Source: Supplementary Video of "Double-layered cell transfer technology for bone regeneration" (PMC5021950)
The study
The authors culture cells on a UV-patterned, tetraethylene glycol-coated glass base and transfer them onto decellularised human amniotic membrane (amnion), a flexible scaffold. Here two cell types are stacked on the base, the second seeded on the first, and transferred together in one step. The authors test the method with several cell combinations and as a graft for mouse skull defects.

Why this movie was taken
It belongs to the tests of handling the cell-bearing amnion, in which the membrane is deformed, for example by stretching and wrinkling. It is fluorescence microscopy. In the related figure, green is GFP in human periodontal ligament stem cells (first layer) and red is the membrane dye PKH26 in the second cell type, mouse osteoblasts (KUSA-A1) or human endothelial cells (HUVEC); which was used here is not stated. The first frame shows green and the last red, one view at a time. The amnion itself is not labelled. Time scale and scale bar are not given; many frames are repeats.

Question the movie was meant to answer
What happens to the two transferred cell layers when the membrane is deformed?

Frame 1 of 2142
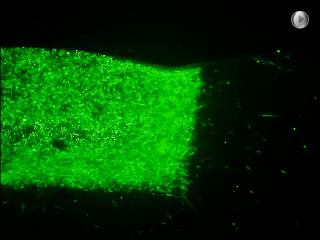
The periodontal ligament stem cells form a dense, nearly continuous sheet on the amnion, and they start this test as one cohesive layer. Their GFP fills a block with fairly sharp borders, probably inherited from the UV-patterned base, where cells adhere only in permitted regions. Spindle-shaped, fibroblast-like cells fringe the margin, and isolated ones lie on the surrounding membrane; they may have migrated out or attached off-pattern, which one frame cannot decide. One small gap interrupts the sheet, either a spot without cells or a local loss during transfer.

The second, PKH26-labelled cell type is not shown in this view, so its position and coverage are still unknown, as is the unlabelled amnion itself. In general, such cells hold to collagen-rich matrix through integrins and to each other through cadherins and the matrix they secrete, and decellularised amnion supplies a thin, pliable basement membrane and stroma.

The test is whether those attachments survive bending and stretching: the layers could follow the membrane, tear, peel off, or slip past each other. The curved upper border suggests the membrane may already be slightly bent or uneven, but the stem-cell layer shows no large tear or detached flap before handling.

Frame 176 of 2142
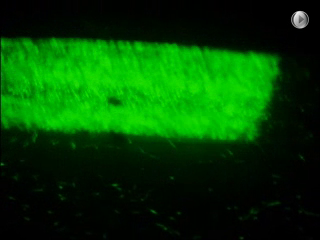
The stem-cell sheet is being carried and deformed passively with the amnion, and it holds together. At first the whole layer shifts with little change in shape, its gap and ragged margin moving with it; the streaked texture is motion blur, not cells elongating. Late in the interval the patch narrows by about a third across its short axis, while the distance from the gap to the patch's end grows by roughly a tenth. That fits a membrane pulled lengthwise and drawn in sideways, although tilting or bending could also foreshorten it.

The once-curved upper border is now nearly straight, supporting the earlier suspicion of slack or bending. The gap flattens but does not spread into a tear, and no edge visibly lifts, so adhesion to matrix and neighbours is probably sharing the load. The GFP signal looks more uniform, perhaps from crowding in projection, but blur prevents judging individual cell shape. The PKH26-labelled layer remains untested here.

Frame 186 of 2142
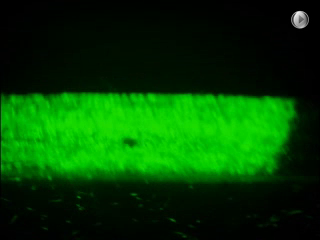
The amnion now wrinkles beside the patch, and the stem-cell sheet goes along with it without coming apart. After a blurred, rapid shift, the membrane between the sheet and the scattered GFP-positive cells shortens abruptly by nearly half, then nearly holds. Most fringe cells there disappear behind a hazy band with a straight edge, while the scattered cells beyond keep their spacing. That pattern fits a fold tucking those cells out of view better than cells crawling or detaching.

The sheet also appears roughly a tenth narrower, all of it between the gap and the border away from the fold; its length from gap to end is essentially unchanged. This uneven shortening favours bending or tilting, weakening my earlier reading of lengthwise stretch.

The gap does not enlarge and no tear appears. Thin, pliable amnion probably takes up the deformation by bending, sparing cell attachments much in-plane strain.

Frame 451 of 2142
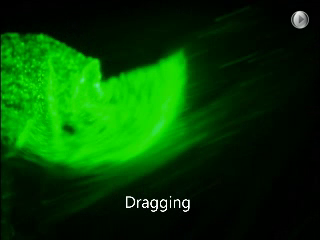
The stem-cell sheet is drawn narrower, widens again, and is then dragged and folded, and it stays with the amnion through all three. It first narrows by about a quarter, mostly before the stretching caption appears. Under the caption, after one brief further narrowing, it widens until it is about an eighth broader than when this interval began, while its length falls by only about 5%. The caption means I discounted stretching too far, but width changes so much more than length that curling or tilting of the amnion must contribute. The gap flattens and reopens with the sheet, so cell attachments seem to follow the membrane rather than rearrange.

Dragging is far harsher. The amnion buckles, its end doubles over and then partly reopens, and the sheet bends in an arc crossed by bright creases, probably where folded GFP-positive layers overlap. A bright streak outside the sheet moves with each push on this end; it is more likely a glint on the handling instrument or a bubble than a cell. The deep notch in the sheet's border meets a crease, so a kink is likelier than a tear, but this must be checked once the membrane flattens. No flap lifts away. Cells on the surrounding membrane blur into roughly parallel streaks, consistent with being carried along by it.

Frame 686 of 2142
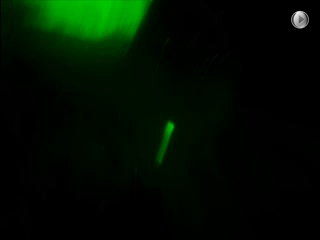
The stem-cell sheet comes through the folding intact: once the amnion opens out, the sheet returns to a continuous block with a straight end and then holds almost still. The deep notch and bright creases vanish, confirming a kink with overlapping layers, not a tear. The original gap keeps its size, and no new bare area opens where the creases ran. Reversal this quick implies that the membrane unfolds while the cells stay attached; crawling or spreading could hardly refill a torn border so fast. Pale ridges remain in the amnion beside the patch, so the scaffold is not fully smoothed.

Renewed dragging folds the sheet's end to a point and pulls the whole sheet out of view. It comes back with its end straight, then swings into a curved band and is swept mostly out of view again after the caption ends. Its dimming there is blur and defocus, not evidence of GFP loss. Two compact bright points, drawn into streaks by motion, stay a fixed distance apart while the sheet is out of view, and one streak shows again at the last sweep. They resemble the streak seen in the earlier dragging, so glints on the handling instrument or a bubble are likelier than shed cell clumps.

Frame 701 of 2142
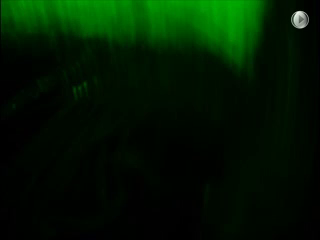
The stem-cell sheet is carried out of view and then returns as one broad, continuous block, so the membrane is still moving it as a unit. Its border re-enters heavily blurred, too blurred to inspect for small tears or to recheck the old gap, but no large piece is missing from the visible stretch. The border advances farther than the scattered cells beside it, which probably means the intervening amnion is flexing or unfolding rather than sliding rigidly.

The bright streak changes angle and curves as the sheet leaves, then disappears. It accompanies this sweep as it did the earlier drags, so it still fits a glint on the instrument or bubble doing the pushing better than a fragment torn from the sheet. A faint point remains when movement slows, but it is too dim to identify. Scattered GFP-positive cells appear as rows of dots, each probably one cell caught at several positions, then as parallel streaks, as expected if they ride on the membrane. None of this is evidence of shedding, though single cells could still be lost unseen.

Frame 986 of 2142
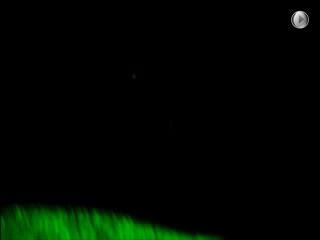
The stem-cell sheet is crumpled, gathered and opened again, and most of it stays bound to the amnion throughout. It first curls into tight, bright ridges, probably overlapping GFP-positive layers. It then forms a long band with lengthwise pleats and a crisp lower border, as expected at a fold, kinks sharply, and reopens to its straight end. Cells beyond that end are still on the membrane. No large flap or tear appears, although two dark spots interrupt the reopened sheet: one may be the old gap, the other a fold shadow, thin coverage or a small new loss.

The sheet is then swept completely out of view, and its streaked border is just re-entering as the interval ends. Two faint GFP-positive points outside the sheet stay in view the whole time, drift only slowly and keep roughly their distance from each other. Points that move together are more likely cells on another part of the amnion or on the dish than loose cells drifting separately in the medium, although that cannot be excluded.

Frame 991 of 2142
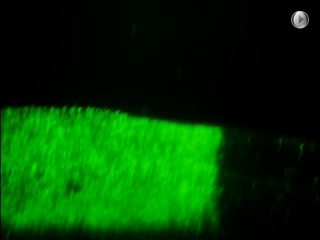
The stem-cell sheet swings back into view with the amnion as one broad block, its straight end and square corner preserved, then holds still. After the crumpling, this return supports continued attachment. One of the two dark spots I flagged persists and is probably the old gap. The fainter one beside it still carries some GFP, which suggests thin coverage rather than bare membrane, and no new tear is evident. Motion blur and the soft lower border leave single-cell losses undetectable.

Fringe cells and those beyond the end show matching hooked streaks, as expected if they ride on the same membrane. The fringe stops abruptly where the border becomes smooth, and a faint membrane edge continues that line past the sheet, so a fold there probably tucks fringe cells out of view.

Outside this line, two faint points move with the sheet but only about half as far, and roughly keep their spacing. They may be cells on another, flexing part of the amnion, so my case for loose cells in the medium is weaker.

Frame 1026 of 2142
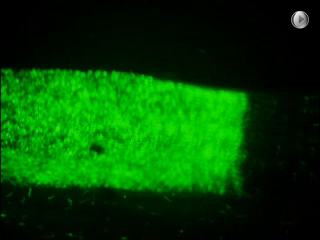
The stem-cell sheet settles, still attached to the amnion, and the pause gives the clearest check yet of what the crumpling cost it. In focus, the sheet shows one compact gap, at nearly its previous distance from the end. The fainter spot I flagged does not resolve into a second hole, so uneven coverage or blur explains it better than local loss.

Along the border away from the fold, spindle-shaped and rounder cells still lie singly on the membrane. They lack a dense sheet around them, so their persistence suggests that anchorage to matrix, probably through integrins, suffices without neighbours' support. Sparse losses would still escape notice. Bright points near the gap may be compact cell bodies, but they fade when motion resumes, so they give no evidence of a cell response.

The opposite border remains smooth near the end, so the fold persists. A faint point beyond it again lags behind the sheet's sideways shift, favouring a separately flexing part of the amnion.

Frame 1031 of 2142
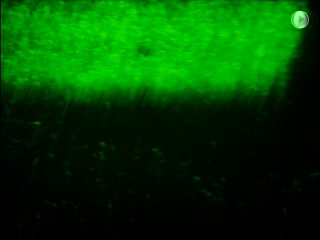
The stem-cell sheet moves off again with the amnion after its pause, as one layer. The whole block, gap included, shifts abruptly, and then the same blurred picture holds, probably a repeated frame rather than a real stop. The gap lies about as far from the nearby long border as before and only slightly farther from the end, so the shift shows no sign of tearing or opening the layer.

Scattered GFP-positive cells well outside the sheet travel in nearly the same direction and keep their spacing, but fall slightly short of the sheet's displacement. The sheet's end, nearly square before, now slants while its long border stays level. Both fit thin amnion flexing or shearing between regions as it is pulled, with cells carried by their local patch, although uneven blur could exaggerate the slant.

The spindle-shaped cells beside the border are reduced to faint oblique streaks, so their apparent thinning is no evidence of detachment. The smooth, folded border is largely out of view.

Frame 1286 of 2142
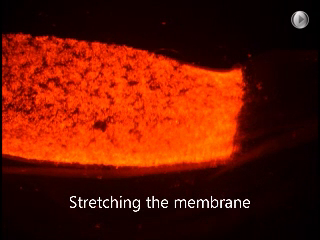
The stem-cell sheet relaxes with the amnion, and the second cell layer then comes into view, still in register with it. As the GFP sheet sharpens, its slanted end is still plainly oblique; it straightens only gradually, to nearly square, while the sheet widens by about two-fifths and shortens by just under a tenth. So the slant was real shear or oblique tension in the membrane, since released, not blur. The gap stays compact and spindle-shaped neighbours remain on the membrane.

PKH26 then reveals a block with a similar end and a gap of much the same outline, at nearly the same distance from the end and from the nearest border. A shared gap suggests that the second cells failed to settle where stem cells were missing, or that both layers were lost together there. The PKH26 layer is patchier, with many small dark clefts that have no counterpart in the GFP texture, so this is not simply GFP bleeding through. Uneven seeding or dye uptake could explain them, but so could losses during handling. The narrower end and dim band along one border probably reflect curled amnion; the cut between views prevents reading them as a strain.

As the stretching caption appears, the layer shifts almost rigidly, its clefts unchanged, so it rides with the membrane but is not yet resisting stretch.

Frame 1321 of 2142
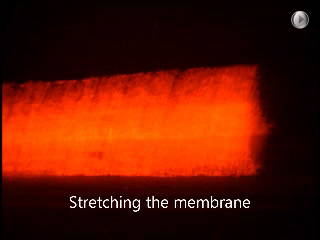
The PKH26-labelled layer now bears the pull, and it lengthens and narrows with the amnion without tearing. The block first sweeps sideways with modest change in length; then the distance from its gap to its end has grown by a little under a tenth, while the gap's distance to the nearest long border falls by about a fifth. Lengthening with sideways narrowing fits stretch better than simple tilting, although the curled borders straighten too, so flattening slack probably contributes. The GFP layer changed in much the same way early in its own test, which suggests, without simultaneous views, that the two layers deform together.

The end stays broad and nearly straight, and the gap looks flattened rather than spreading, so cell adhesions appear to hold. The clefts blur into streaks, hiding any single-cell loss. In the final bright band the layers may overlap at a fold, but two positions caught in one exposure would look similar, so its full width is not a reliable measure of strain.

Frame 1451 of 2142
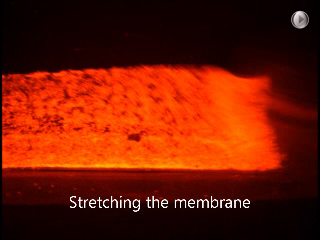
The PKH26-labelled layer narrows further and then widens again with the amnion, its attachments holding through the cycle. At its narrowest it has lost about two-fifths of the width it had at the gap before the pull, with only slight added length; the side farther from the gap loses most, so tilting or curling of the amnion probably adds to stretch. Width then returns gradually to about nine-tenths of that resting value while length shortens by about 5%. The GFP layer also regained its width, so both layers seem to follow a largely reversible membrane change.

Once blur clears, the gap is compact and the same group of clefts stays recognisable as the sheet widens. The clefts look more open as the sheet relaxes, so they are probably uneven coverage made visible by unfolding rather than new tears. The fringe at the end also remains.

Finally the end slants and its far corner dips and smears beside a hazy ridge in the amnion, suggesting a local bend; blur there hides any small losses.

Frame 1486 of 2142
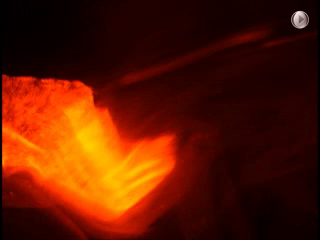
The PKH26-labelled layer now meets sharp folding rather than simple stretch, and it follows the amnion without visibly splitting. Its end gathers into a narrow neck while one border bulges, then curls into a hook that is briefly held almost still before partly reopening into a bent block. The brightest bands and pleats probably mark overlapping dye-labelled cells; a gain this fast is unlikely to be a biological response.

A paired dark spot lies inside the hook. It may be the old gap distorted by bending or an opening between folds, so it is not firm evidence of loss. As the sheet refocuses, fine clefts persist in its flatter part and labelled cells bridge the bend. The stepped end resembles the kink that GFP-positive cells survived, but a tear there cannot be excluded until it flattens.

Two compact bright objects beyond the sheet streak in parallel and keep their spacing inside a rounded, faintly glowing outline that arrives with the push. A similar bright pair appeared beside the GFP-labelled sheet when it was dragged. Showing in both views and only during pushes, they are more likely glints on the handling instrument or a bubble than PKH26-labelled clumps, so they do not count as shedding.

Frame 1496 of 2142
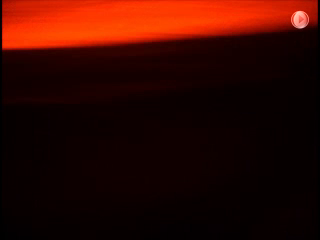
The PKH26-labelled layer comes out of its hook and is swept out of view with the amnion, still as one broad sheet. The folded end flings outward while the flatter part, with its clefts, hardly moves; the whole sheet is then carried off. The bright fold dims as this happens, supporting overlapping labelled cells rather than a change in dye, although one exposure catching both positions also spreads the light.

A small dark spot shows near the bend as the bright fold fades, probably the old gap, still compact. The border still in view at the end is straight and continuous, and no detached flap trails behind. A faint band keeps running alongside it, probably the edge of the amnion, as expected if cells and membrane travel together.

The streaks turn from crosswise to lengthwise, reflecting a change in pulling direction, not cell alignment. The stepped end is out of view, so I still cannot exclude a tear there.

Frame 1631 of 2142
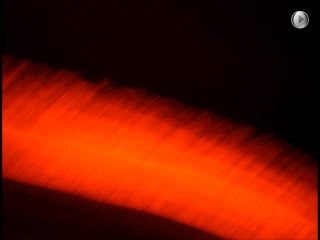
The PKH26-labelled layer returns in focus as a continuous sheet, then gathers into lengthwise pleats as the amnion is pulled. One part swings first, blurring into crosswise streaks while the rest stays comparatively sharp, so the membrane is flexing locally. During the pause that follows, the sheet tapers toward the pulled part. Its pleats and border brighten, probably because labelled cells overlap in folds.

Many small clefts remain, but none visibly joins another into a tear along the pleats. This suggests bending is again sparing cell adhesions much strain. The far margin is ragged but continuous; the old gap and stepped end cannot be identified, so local loss there remains possible.

The bright points outside the sheet move with it in a graded way: those beside the pulled part streak and shift about three times as far as those near the quieter part, all in the same direction. That is the pattern expected of cells or particles riding on one continuous, flexing amnion, so they give no sign of shedding. The layer finally sweeps away as one blurred band, with no separate flap.

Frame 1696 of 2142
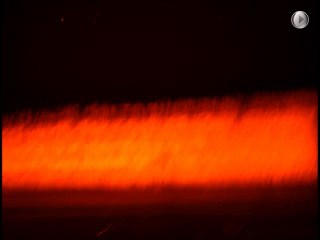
The PKH26-labelled layer is pulled back and forth with the amnion, crosswise and then along its length, and it stays one continuous band. It is carried completely out of view, swings back and briefly sharpens, showing the familiar small clefts without a tear running through them. A stepped bright strip along one border probably marks a lengthwise fold where labelled cells overlap, and the dim band beside it is probably curled amnion.

A compact dark spot nearer that border is probably the old gap, which I could not find in my last note. It shifts lengthwise with the sheet, keeps roughly its distance from the border and does not visibly spread, so neighbouring cells appear to hold. Faint objects outside this border streak much as the sheet does, suggesting attachment to moving amnion; one point across the opposite border stays sharp, so it probably lies elsewhere.

What may be the sheet's end is just entering view, too blurred to settle whether its earlier step was a tear.

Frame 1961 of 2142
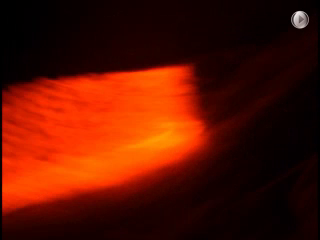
The PKH26-labelled layer goes through its sharpest folding yet, and it reopens with the amnion as one sheet. It first sharpens with the old gap compact. It then doubles into angular pleats, brightest where labelled cells probably overlap, while a dim rounded mass covers its end. This mass carries the same pair of bright spots seen at the earlier hook, keeps them a fixed distance apart, and moves off as the end is freed, so it is more likely the handling instrument or a bubble than tissue, though a lifted fold of amnion may lie over it. The end emerges while the pleats persist; then the sheet opens into a broad block.

The straight, square-cornered end settles my earlier doubt: the step was a kink, not a tear. The gap remains compact beside a fold along the border, and no split follows the former creases, so adhesion to matrix and neighbours probably held. Many clefts look wider in the reopened sheet; flattening may expose them, but small losses are possible.

Beyond the end, branching wrinkles in the amnion become nearly parallel ridges, suggesting tension returns along them. Their faint glow may be matrix autofluorescence, scattered light or stray dye. A new crease then forms near the border before renewed motion blurs the sheet.

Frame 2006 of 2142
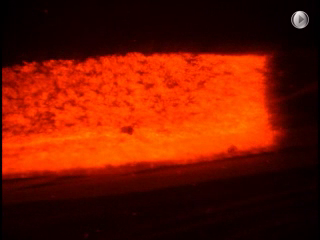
The PKH26-labelled layer is drawn lengthwise with the amnion after a brief pause, and the crease that had just formed along its border largely flattens, leaving no split. During the pause the crease is continuous with membrane ridges fanning from the sheet's corner, so an oblique pull was probably gathering membrane and cells together. As the sheet shifts, those ridges swing nearly parallel to the border and the bright crease fades into a broad, faint band, as expected when overlapping labelled cells spread out.

The gap-to-end distance grows by just under a tenth and then holds, while total width at the gap barely changes. The gap-to-border distance on the creased side increases by about a quarter. This favours unfolding, perhaps with slight stretch, over strong strain on cell adhesions.

The gap stays compact, and a smaller dark spot beside the border was already present before the shift. The clefts look no larger, so progressive loss is less likely, though softer focus near the end could hide single-cell losses.

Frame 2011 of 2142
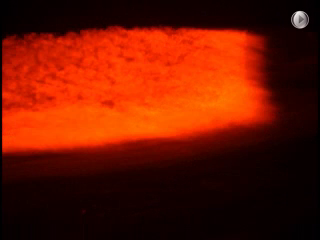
The PKH26-labelled layer is jerked off again with the amnion and travels almost as a rigid block, retreating lengthwise while also shifting sideways. The gap and the sheet's sharper end edge move together by about the same amount, and the gap stays nearly as far from both long borders, so this pull adds little strain to the cells. The move is abrupt and the same blurred picture then holds, probably a repeated frame rather than a real pause.

The dim strip beyond the end reaches about as far as the end did before. It is therefore probably one exposure catching movement, not cells spreading or a flap lifting, although a slight bend in the amnion could contribute.

The gap flattens into a faint streak and the clefts soften together, as motion blur would produce. The smaller dark spot beside the border is no longer distinguishable, so its apparent closure is not evidence of recovery, and small losses cannot be judged here.

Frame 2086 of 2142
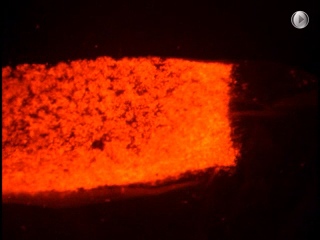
The PKH26-labelled layer relaxes with the amnion and stays one sheet. After a still pause, it swings crosswise in a brief blur, then settles about one-seventh wider and roughly 4-5% shorter. The border side broadens first, where the bright strip fades, so an overlap there is probably opening; at the gap, the lasting gain lies mostly on the opposite side. At the same time the several parallel amnion ridges beyond the end reduce to about one, as expected if lengthwise tension is released.

The gap opens from flattened to rounder, but only to about the size it had when this layer first came into view. The familiar clefts open crosswise in the same pattern and cover no more of the sheet than they did at that first view, so the layer is recovering passively with its scaffold, its adhesions apparently intact.

The smaller dark spot returned once blur cleared, confirming that its closure was only apparent. It then merges with a ragged dark strip at the border, probably uneven margin exposed by unfolding, though a small loss of edge cells is possible. Labelled cells still lie beyond the end.

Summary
Human periodontal ligament stem cells (GFP) and a second, PKH26-labelled cell type share a patterned block on thin, flexible amnion. Cell adhesions to matrix and neighbours, not visible here, presumably hold them while the membrane bends. The stem-cell sheet starts continuous with one gap (frame 1). It narrows to less than half its starting width at the gap and largely regains it, then kinks and creases under dragging (by frame 451), but reopens without a tear (by frame 686). It survives crumpling too; the gap keeps its size in the pause before frame 1026, and the sheet relaxes to near its starting shape. The view switches to PKH26 before frame 1286. That layer narrows by about two-fifths at the gap and recovers about nine-tenths of its width (frames 1286–1451), folds into hooks and pleats (1486–1631), and reopens with a square-cornered end (by frame 1961). After a last pull it relaxes, with its gap and cleft pattern recognisable (frame 2086). Changes this rapid and reversible reflect passive deformation of the membrane and cells; no active cell response is visible.

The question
Partly answered. Each layer moves and folds with the amnion and recovers as a continuous sheet, without a large tear or detached flap. For the stem cells, frames 1, 451, 686 and the pauses before 1026 and before the switch show this best: the fine GFP texture at the end of that test still matches frame 1, patch by patch. For the PKH26-labelled cells, 1286, 1451, 1961 and 2086 show it; the gap ends at about its first size and the clefts cover no more of the sheet. This agrees with later work from the method's users, who state that transferred cells stay on amnion after stretching, holding and dragging (PMC6337301). Matching gaps and ends suggest the layers stay in register, but they are never shown together, so slip between them is not tested directly. The bright paired spots seen during pushes, in both views, are probably the instrument or a bubble, not shed cells. Blur, folds and low magnification hide single-cell losses, and a ragged border strip near the end could be minor loss. Width changes far more than length, so curling and tilting mix with strain, which is uncalibrated. Viability and later function are not shown.

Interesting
First, the layers seem to share a gap of similar outline (frames 1 and 1286). The second cells may need the first layer to settle on, or both may have been lost together during transfer. I am fairly sure of the match, not of its cause. Imaging both channels before and after transfer would separate these.

Second, the PKH26 layer has many clefts in the interior but few near the patch end (frames 1286, 2086), and the stem-cell sheet shows no matching pattern. Second-cell density may vary across the patch, although curvature or dye uptake could contribute. I am confident of the pattern, moderately of a density difference. The clefts were there before this layer's test and did not spread, so this handling did not make them. Nuclear staining and confocal sections of flattened membrane would test the cause.

Third, isolated GFP-positive cells outside the sheet persist through handling (frame 1 and the pause before 1026), suggesting that matrix anchorage holds without a surrounding sheet. I am moderately sure, because individuals were not tracked throughout. Tracking them under calibrated strain, with integrin or cadherin blocked in separate samples, would compare the two attachments.

